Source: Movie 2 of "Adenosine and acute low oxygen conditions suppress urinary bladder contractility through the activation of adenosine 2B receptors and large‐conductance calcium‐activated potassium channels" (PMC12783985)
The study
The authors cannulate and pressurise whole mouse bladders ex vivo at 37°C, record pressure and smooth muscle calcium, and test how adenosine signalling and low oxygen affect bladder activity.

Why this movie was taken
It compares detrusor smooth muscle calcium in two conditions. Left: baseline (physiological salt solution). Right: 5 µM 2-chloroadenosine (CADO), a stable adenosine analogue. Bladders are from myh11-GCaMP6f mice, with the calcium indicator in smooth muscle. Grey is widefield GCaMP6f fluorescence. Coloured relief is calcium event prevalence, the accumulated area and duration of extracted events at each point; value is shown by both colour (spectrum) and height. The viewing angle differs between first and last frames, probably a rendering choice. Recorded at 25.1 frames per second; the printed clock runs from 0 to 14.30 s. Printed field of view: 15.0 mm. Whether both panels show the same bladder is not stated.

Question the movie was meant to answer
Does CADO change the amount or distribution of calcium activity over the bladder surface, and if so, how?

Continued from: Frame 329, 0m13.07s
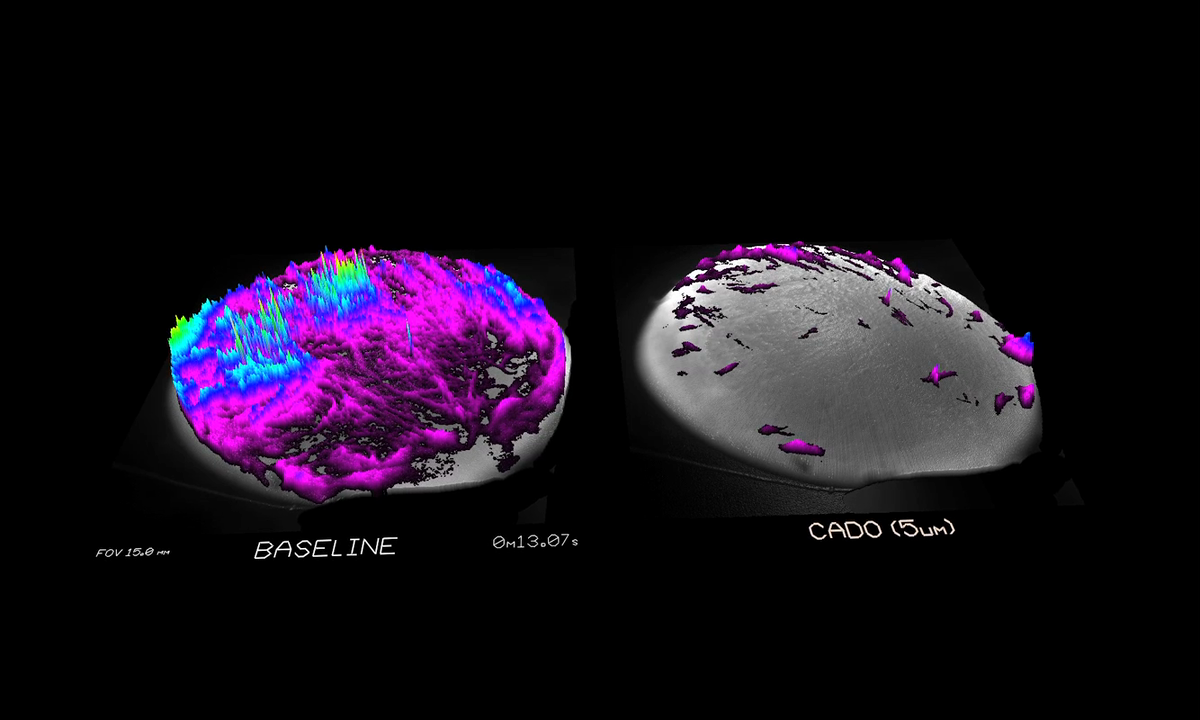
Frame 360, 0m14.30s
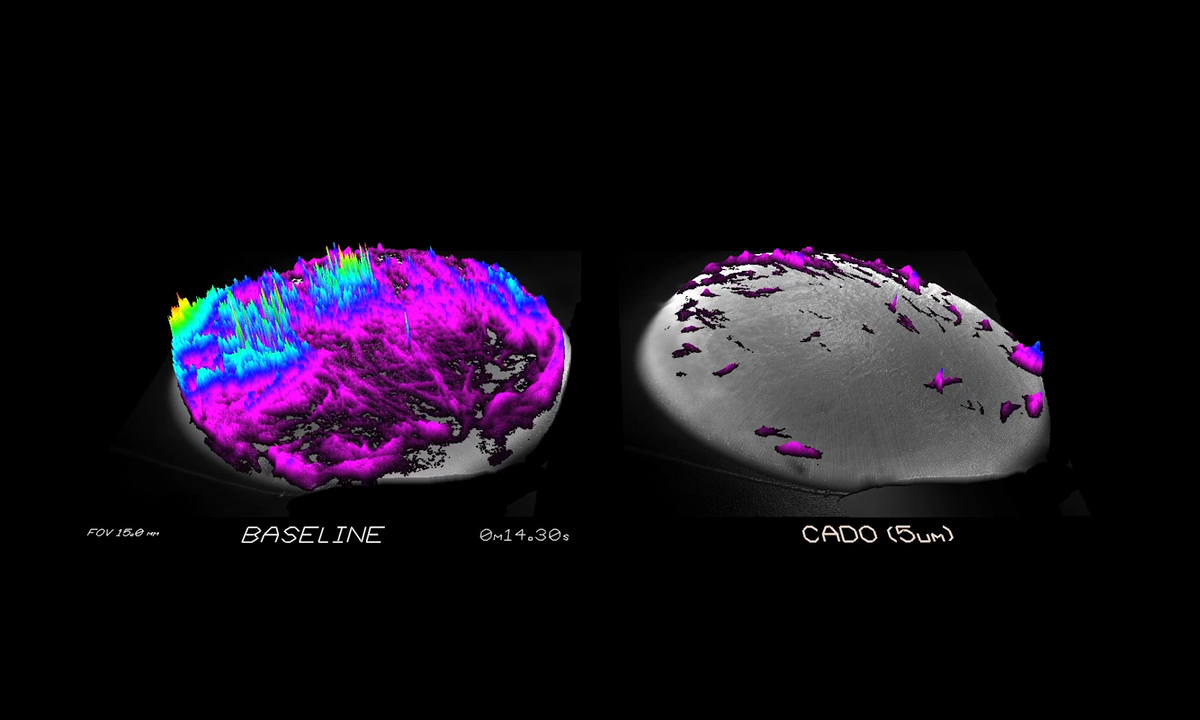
At baseline, the detrusor begins another bout on both sides of the wall. The outer left flank fires from about 13.1 s and peaks near 13.6 s, some 3.2 s after its previous peak. Activity then spreads as before: streaks reach the lower flank, the inner flank ignites from about 14.1 s, and previously silent muscle at the lower-left edge fires from about 13.9 s. The dome joins weakly from about 13.0 s, as do the band beside it, the right flank and the right margin, so the bout is widespread even though the dome adds little prevalence.

Under CADO, only tiny flecks appear near the right margin and existing patches grow slightly. After 14.3 s about nine-tenths of the visible baseline wall has fired, sparing mainly right mid-wall remnants and the lower right edge; under CADO the figure is about 7%, in isolated patches mainly near the margins. CADO therefore appears to reduce both the amount and spread of calcium activity without abolishing initiation. In the study's companion movie CADO fails to silence muscle treated with the A2B blocker PSB 603, while forskolin, which raises cAMP, still does, so A2B receptors acting through cAMP are the likely route; hyperpolarisation as the final step is not measured. A change in stretch between recordings cannot be excluded here.

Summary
The detrusor is a network of smooth muscle bundles that fire calcium action potentials during filling. Other work shows that these pass between cells through gap junctions, and that transient contractions during filling coincide with sensory nerve firing (PMC13134435). At baseline, bundles fired in several places from the start, and territories joined by 1.55 s. Activity then moved round the wall in regional waves. On the left side it passed from shoulder to outer flank (from about 1.5 and 2.3 s), into the inner flank (3.4 s), then down and along oblique bundles to the lower right wall by about 4.9 s; similar inward sweeps followed at about 7.1 to 8.4 s and 9.2 to 11.3 s. The authors' event-extraction movie of the same recording shows continuous fronts, so conduction is likely. The dome and shoulder fired for almost 2 s from about 5 s. Bouts were separated by quiet spells, near 8.6 s and from 11.5 to 12.3 s. No single wave covered the organ, yet about nine-tenths of the visible wall had fired by 14.30 s.

Under CADO, the muscle produced short, isolated events along bundles throughout. Clusters grew at the left shoulder, upper wall and right margin, but no broad territory was recruited. A2B receptors acting through cAMP are the likely cause; hyperpolarisation is a plausible last step, but voltage was not measured.

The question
Yes: CADO is associated with much less detrusor calcium activity and a different distribution. By 3.35 s baseline events cover over half of the wall, and under CADO about 1%. At 14.30 s the figures are about 90% and 7%. Baseline muscle accumulates tall peaks at the dome and left flank, showing repeated or prolonged activity; CADO muscle has little such buildup except at the right margin, and its central wall remains mostly silent.

This movie alone answers the causal question only partly: it is one 14.3 s comparison without washout or vehicle, and weaker events might escape detection. The companion movies add the missing controls as single examples. With the A2B blocker PSB 603, about three-quarters of the wall fires both without and with CADO, while adding forskolin reduces this to about 2%. Hypoxia also leaves the muscle nearly silent (about 7%), and with PSB 603 it stays active (about three-quarters), so low oxygen may quiet the bladder by the same receptor. Reduced initiation and reduced spread cannot be fully separated.

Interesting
The baseline inner left flank fires at about 0.6, 4.2, 7.7 and 11.0 s, and starts again after 14.1 s, a regular 3.3 to 3.6 s cycle. The outer flank and dome are less regular, at roughly 2.7 to 4.6 s. A local oscillator with slow recovery, or a wave returning round the wall, could set this rhythm. Confidence is moderate, given few cycles; longer recordings, then blockers of gap junctions, calcium stores or potassium channels, could test it.

CADO spares activity mainly near the upper and lateral margins, and one right-margin patch fires repeatedly or for longer. Bundles there may be more excitable or have fewer inhibitory receptors. Confidence is low to moderate, because the curved wall seen edge-on could concentrate signal. Rotating the bladder and mapping receptors would help.

Both panels at time zero share wall folds, a dark mark low on the wall and radiating bundle lines, so this is probably one bladder imaged in both conditions. Its outline differs slightly, but the two panels are also drawn at different viewing angles, so changed tone or stretch cannot be judged. Confidence is fairly high for shared identity and low for changed tone. Comparing pressure and volume would test it.

